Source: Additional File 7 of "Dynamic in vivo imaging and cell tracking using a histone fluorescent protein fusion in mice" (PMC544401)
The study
The authors made mouse embryonic stem cells and a mouse strain that carry human histone H2B fused to the green fluorescent protein EGFP, driven by the ubiquitous CAG promoter. They test the fusion as a chromatin label for following cells in living samples with several kinds of microscope.

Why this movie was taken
It is the long-term, low-resolution example among the time-lapse tests. Many live preimplantation mouse embryos, hemizygous for the transgene (CAG::H2B-EGFP Tg/+), are cultured on the microscope stage and filmed together in one field by wide-field epifluorescence. There is no other treatment. The single grey channel is H2B-EGFP, which marks chromatin, so bright spots are nuclei or condensed chromosomes; being wide-field, the image includes out-of-focus light. The paper describes the sequence as 24 hours long; the interval between frames is not stated, and no clock or scale bar is visible in the first and last frames. Playback is 6 frames per second.

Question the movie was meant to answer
Can nuclei and embryos be followed over long-term imaging with this label, and how do the embryos develop on the stage?

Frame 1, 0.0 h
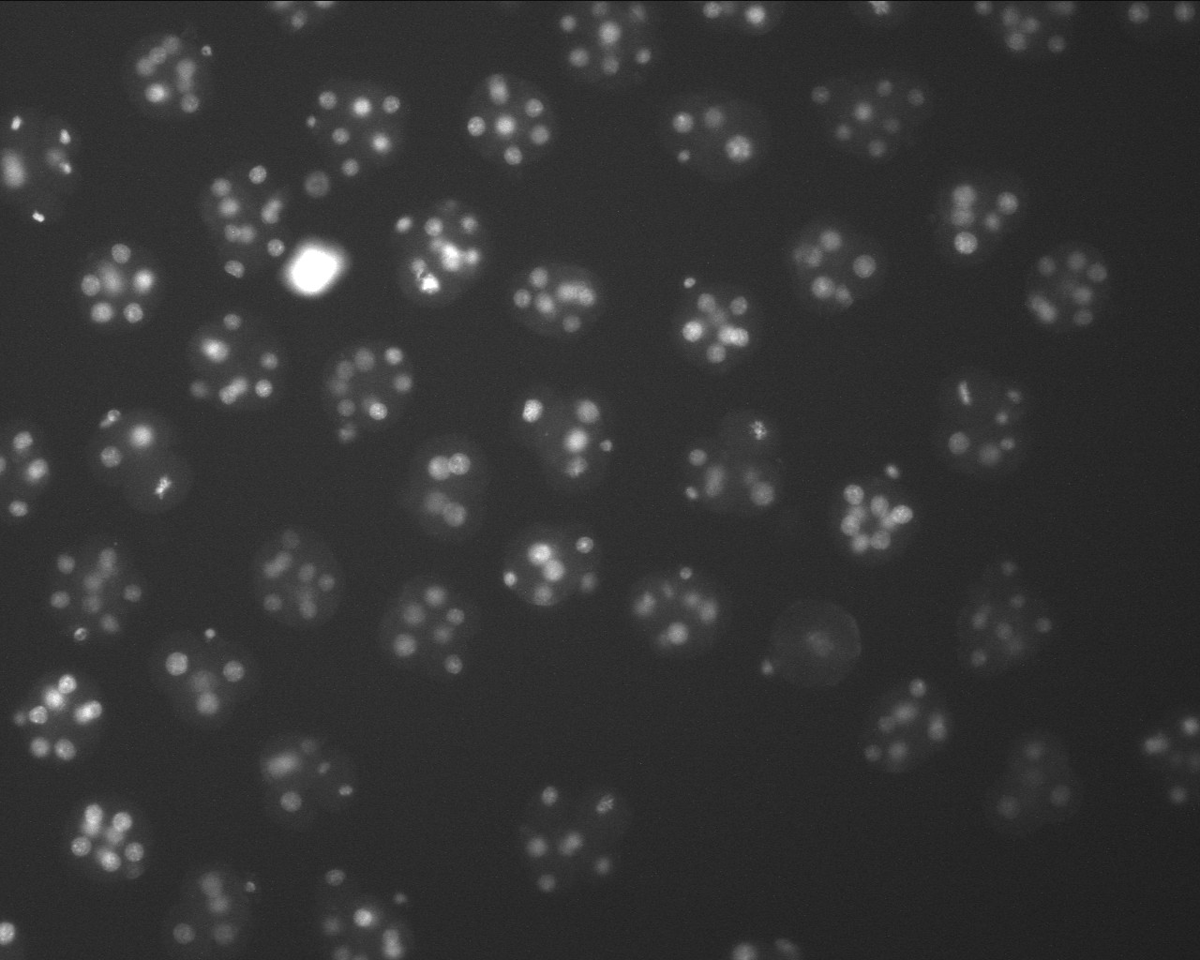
These are preimplantation mouse embryos at cleavage stage, each a self-contained ball of blastomeres that divides without growing, so its cells get smaller as nuclei multiply. H2B-EGFP is built into nucleosomes, so it marks chromatin through both interphase and mitosis. In normal development, blastomeres flatten together (compaction) around the 8-cell stage. Outer cells then become trophectoderm, which pumps fluid into a blastocoel, while inner cells form the inner cell mass. The experiment asks whether labelled embryos can follow this course under repeated illumination on the stage, with their nuclei still traceable.

Most embryos now hold roughly four to ten visible nuclei, centred near the 8-cell stage, though overlap in this wide-field view makes counts approximate. Round, evenly filled nuclei show that most blastomeres are in interphase. A few contain compact bars or ragged clumps of chromatin, consistent with metaphase or prometaphase, so division is asynchronous between and within embryos. Small bright bodies at some embryo edges are probably polar bodies or fragments. No embryo shows a clear blastocoel. Label brightness varies between embryos, perhaps from uneven transgene expression. One embryo with only diffuse signal and no distinct set of nuclei is probably arrested or degenerating; the saturated mass may be dead material or debris.

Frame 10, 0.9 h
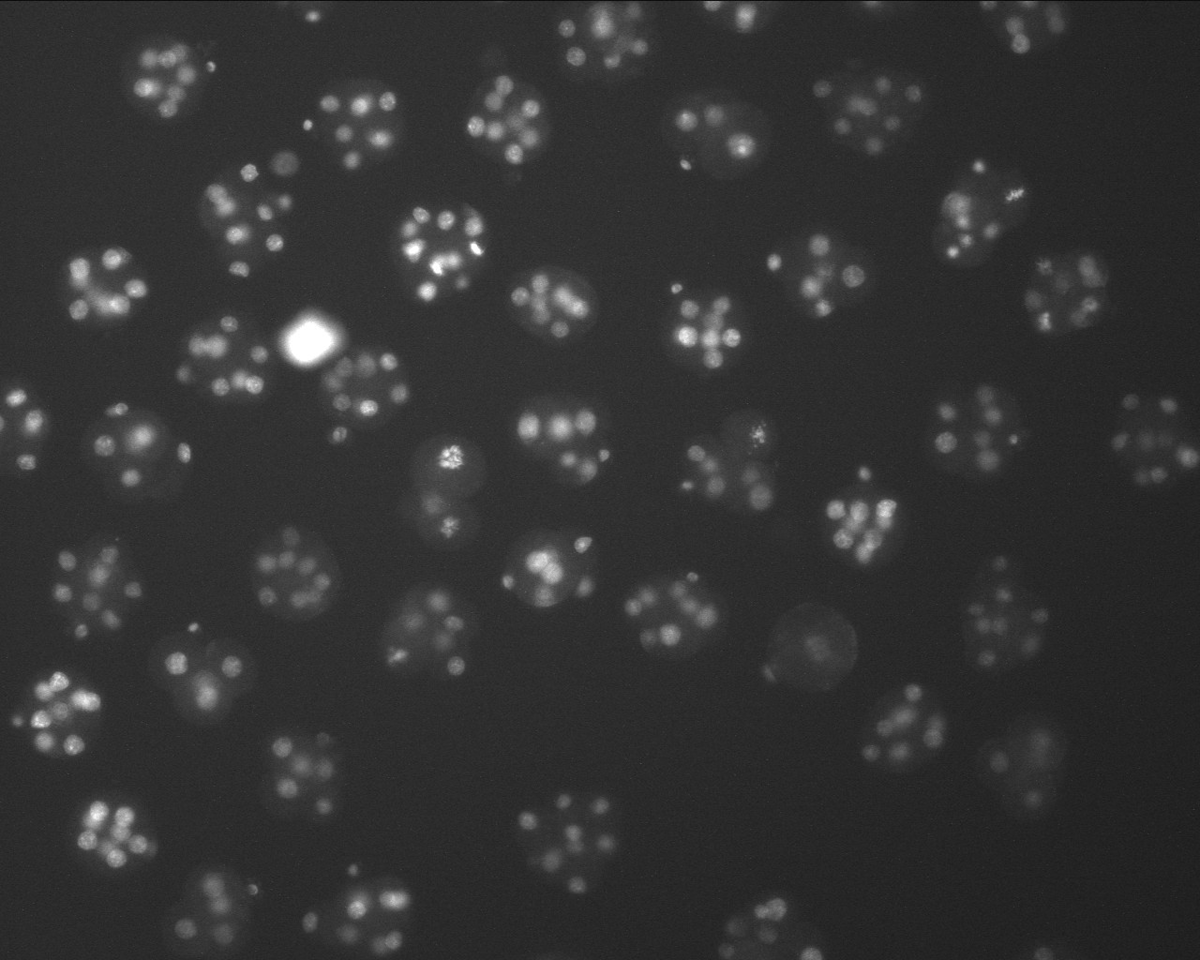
Blastomeres are completing one round of cleavage while others enter the next, still out of step with their neighbours. In the embryo whose large blastomere held a metaphase plate, sister chromatids have separated within about 0.2 h. The two compact masses then swelled into rounder daughter nuclei over roughly the next half hour, so chromatin decondensation is slower than anaphase itself. The brightest embryo also passed through several condensed, bar-like mitotic figures.

New divisions are starting elsewhere. In one embryo of large blastomeres, interphase nuclei condensed late in the interval into ragged prometaphase-like clumps, nearly together in two cells. Two adjoining nuclei in its upper blastomere seem to give a single clump, perhaps because that cell was binucleate, though overlap could mislead.

One blastomere elsewhere has kept condensed chromatin throughout, probably through slow or stalled chromosome alignment. The diffuse embryo remains unchanged, supporting arrest, and no blastocoel is evident.

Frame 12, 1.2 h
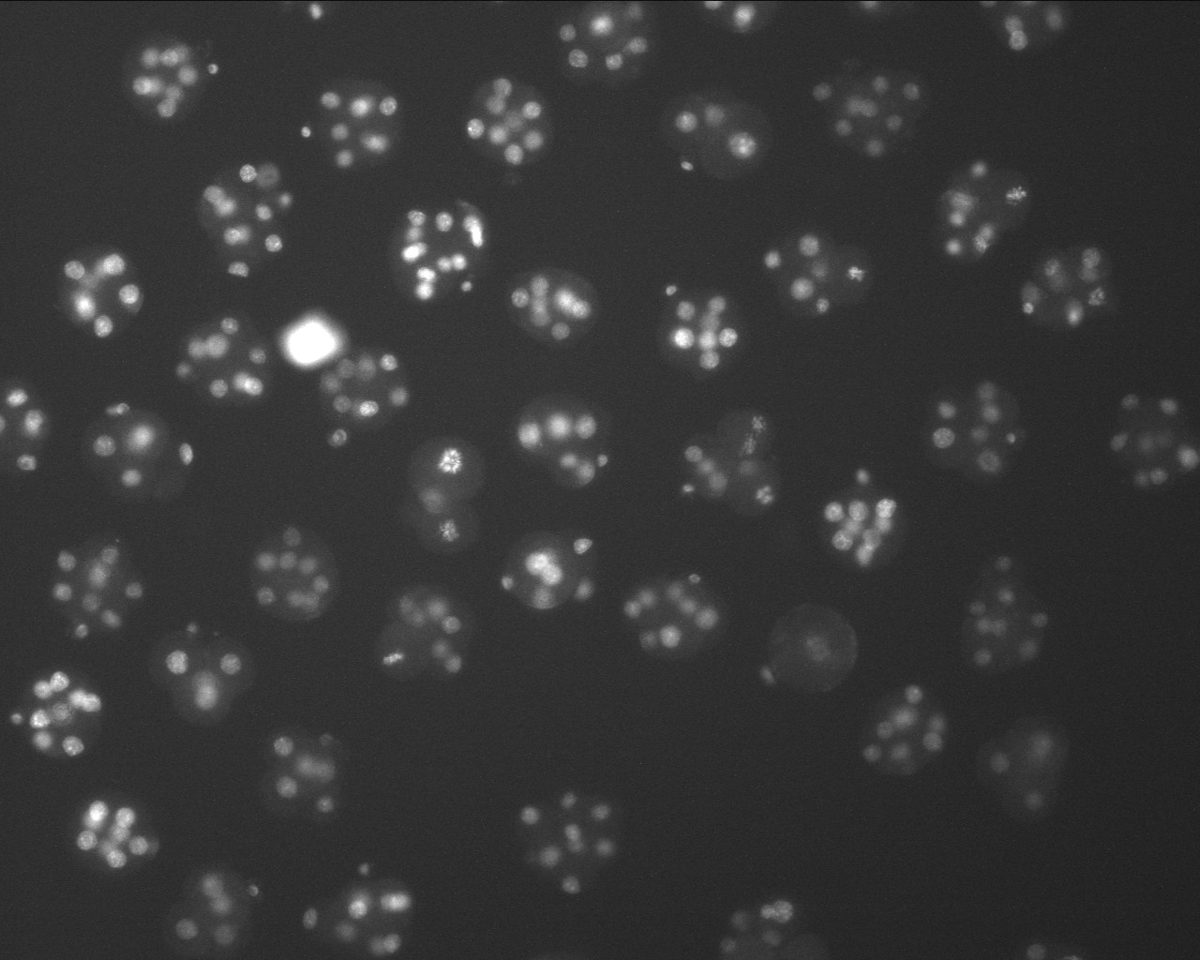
More blastomeres are entering mitosis, while several already in it have yet to separate their chromatids. In an embryo with a few large cells, a nucleus still round at 1.0 h has become a small star-like clump, so visible condensation can take under 0.2 h. In the embryo with the long-condensed blastomere, a second nucleus has condensed in another cell. The ragged chromatin beside the first is either a further mitosis or chromosomes spreading out within the same cell.

The two large mitotic cells noted earlier still hold ragged clumps, without a clear plate or anaphase. Prometaphase therefore outlasts chromosome condensation here, probably while the spindle captures and aligns chromosomes. In the brightest embryo, the sharp bars at 1.0 h have given way to paired or elongated bodies, consistent with anaphase, though overlap hides which are sisters.

A dim round body now touches the embryo above the saturated mass. It lay clearly apart from any embryo at 0 h, so it is probably a loose cell or fragment brought in by drift, and its approach is not evidence of compaction. Nothing else in this short interval shows blastomeres flattening together.

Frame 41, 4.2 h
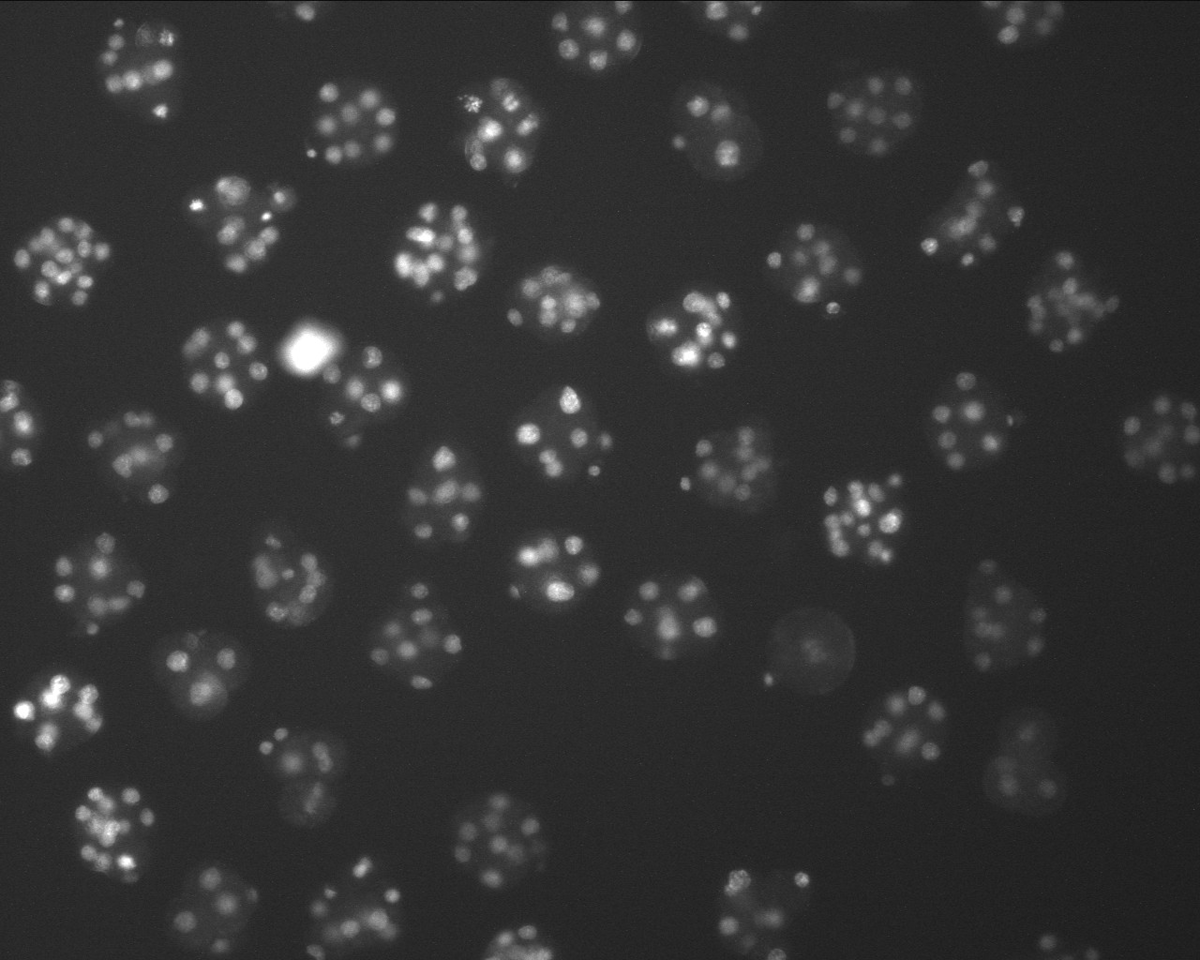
The cleavage wave has carried the fastest embryos from roughly 8 toward 16 cells. At the left edge, one embryo's six or seven visible nuclei have become about 14 smaller ones, as expected when division partitions a fixed volume; two other bright embryos show similar gains.

The two prometaphase cells in the large-celled embryo had produced rounded daughter nuclei by 1.7 h. Another of its cells formed a ragged clump at 2.7 h, which gave way to two separated compact bodies by 3.1 h and rounder nuclei by 3.7 h. Mitosis is therefore brief, while each cell's entry is staggered.

The embryo with long-condensed chromatin now has about nine round nuclei and a smoother outline, so a permanent stall there is unlikely. The smoother outline may reflect compaction, though membranes are unlabelled.

Fresh ragged clumps show that divisions continue elsewhere. One three-nucleus embryo did not divide, perhaps through delay or arrest, and the diffuse embryo is unchanged. No blastocoel is evident.

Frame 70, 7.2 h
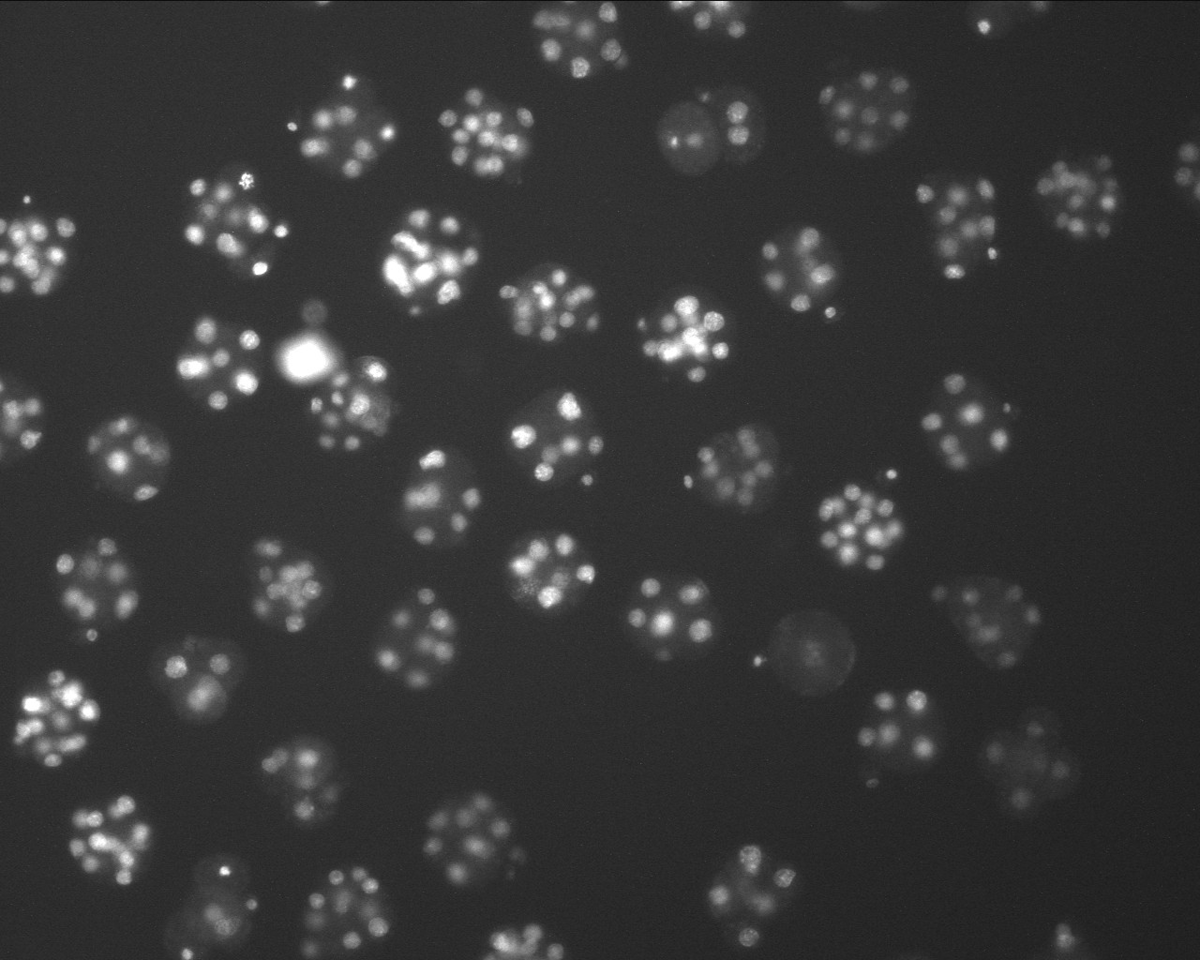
The cleavage wave is reaching slower embryos, while many others stay in interphase between divisions. A bright embryo at lower left went from about seven large or clumped nuclei to roughly a dozen smaller ones. The upper embryo with ragged chromatin at 4.2 h held many round nuclei by about 5.2–5.7 h, so those cells probably completed mitosis.

Timing remains staggered within embryos. In one upper-left embryo, a compact body visible by 6.2 h stayed condensed for an hour, and another became speckled by 7.2 h. Slow mitosis or chromatin breakdown in dying cells could explain either. A neighbouring embryo gained two compact bodies only after 6.7 h, consistent with mitotic entry.

The two-lobed embryo at lower left has drawn into a more continuous outline. This fits growing adhesion, although rotation could contribute. The three-nucleus embryo and the diffuse one still have not divided, strengthening the case for arrest. No blastocoel is evident.

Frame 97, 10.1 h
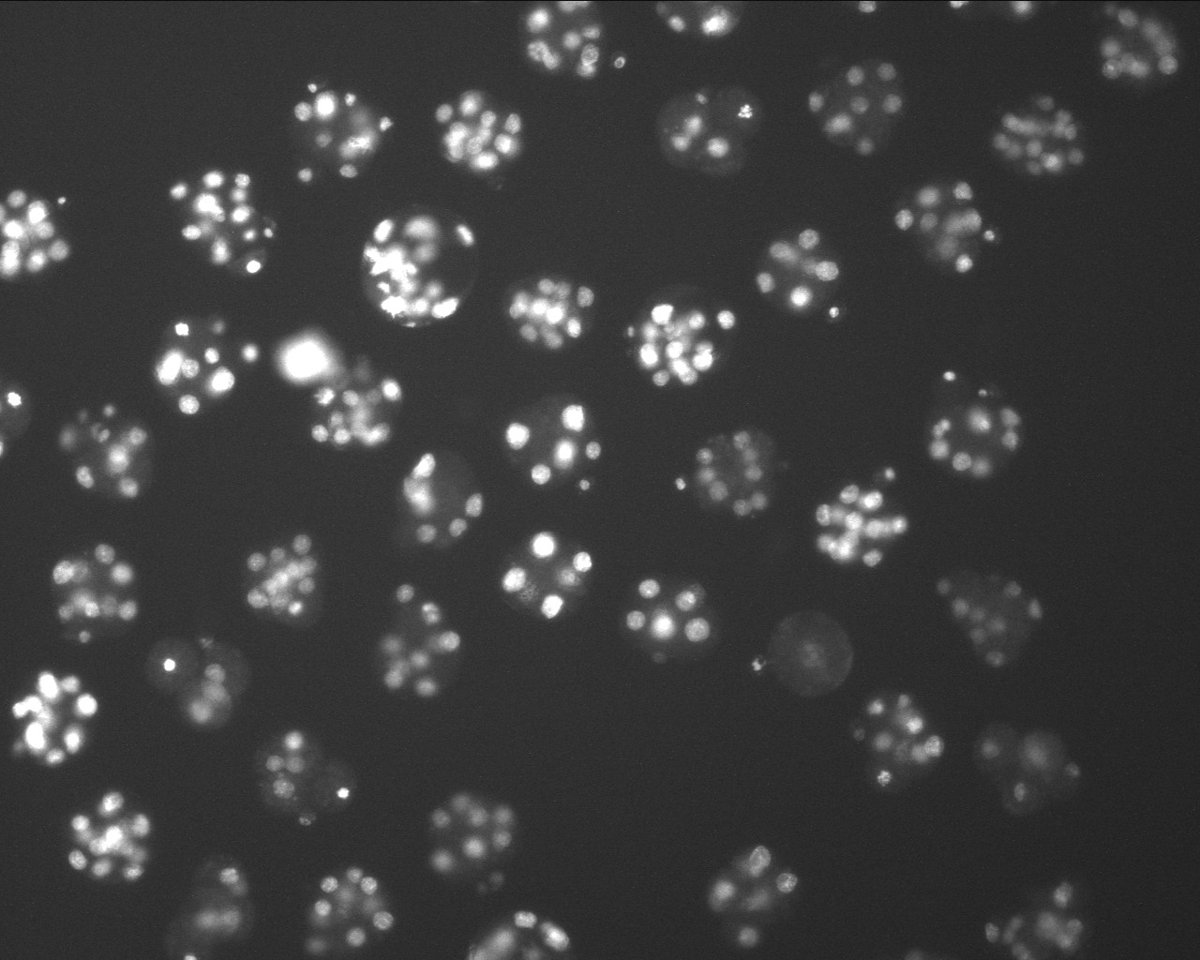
The most advanced embryo, the brightest one, is cavitating, the first clear blastocoel here. From about 8.2 h a dim space opens among its nuclei, which are pushed outward and flattened along an expanding rim. In mouse embryos, trophectoderm pumps sodium, water follows osmotically, and tight junctions hold the fluid. Its cells divide while the cavity grows: from about 9.4 h nuclei on one side turn ragged and star-like, and by 10.1 h several condensed bodies crowd there. That crowding is therefore at least partly clustered mitosis and does not locate an inner cell mass. An embryo at the lower edge shows a similar ring of flattened nuclei.

Other embryos are still cleaving. Beside the saturated mass, a nucleus became ragged at 8.6 h, compact at 9.1 h and two separated bodies by 9.6 h, consistent with anaphase. The upper-left embryo's speckled body compacted by 7.8 h among increasing nuclei, favouring mitosis over breakdown, but its lower compact body persists and may be pyknotic.

Embryos with about three nuclei now contain newly condensed chromatin, so permanent arrest is less certain, although cell death could look similar. The two-lobed embryo has bulged apart again by about 8.7 h, with a compact body in the protruding cell, so its smoother outline was not lasting compaction. The diffuse embryo is unchanged.

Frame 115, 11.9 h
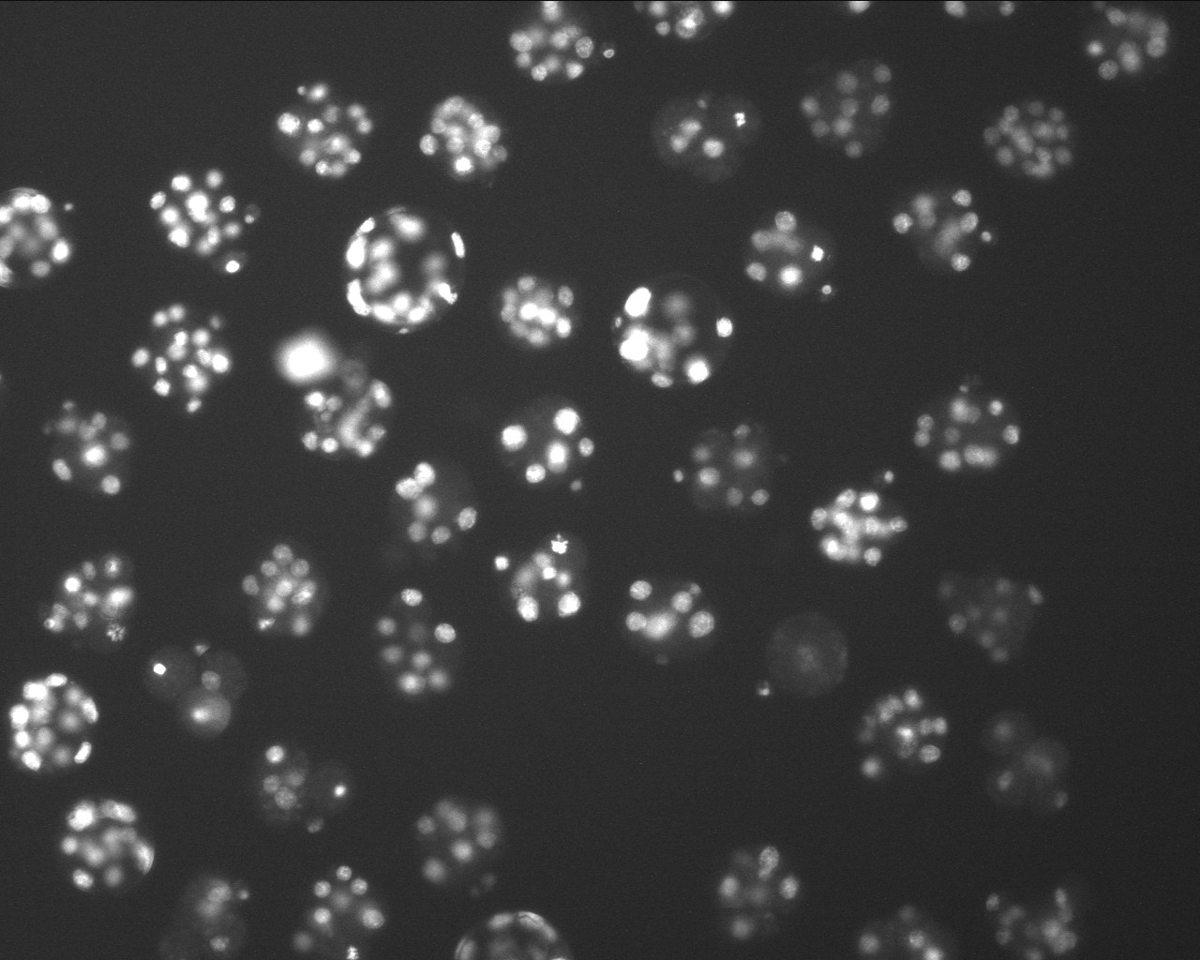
A second embryo is now cavitating. The bright neighbour of the first blastocyst was a packed cluster at 10.1 h. From about 10.7 h its nuclei spread apart, and by 11.9 h several lie along a wider rim, with the brightest to one side. Fluid probably accumulated between its cells within about an hour. Rim-hugging, flattened nuclei in embryos at the left and lower left suggest earlier cavitation there, while the lower-edge embryo's ring is clearer.

In the first blastocyst, the clustered ragged figures give way to rounder bodies by about 10.7 h, so that burst of mitosis has probably finished, and nuclei are more evenly spread around the rim. A further ragged figure in its wall from 11.4 h shows that division continues as the cavity enlarges.

Cleavage continues in slower embryos. Beside the saturated mass, a clump present at 10.4 h split into two bodies by 10.7 h, then rounded. To its left, an embryo passed through ragged figures to reach roughly 16 smaller nuclei. A large-nucleus embryo, long in interphase, shows speckled chromatin at 11.3 h and star-like clumping by 11.9 h, consistent with mitotic entry. The diffuse embryo is unchanged.

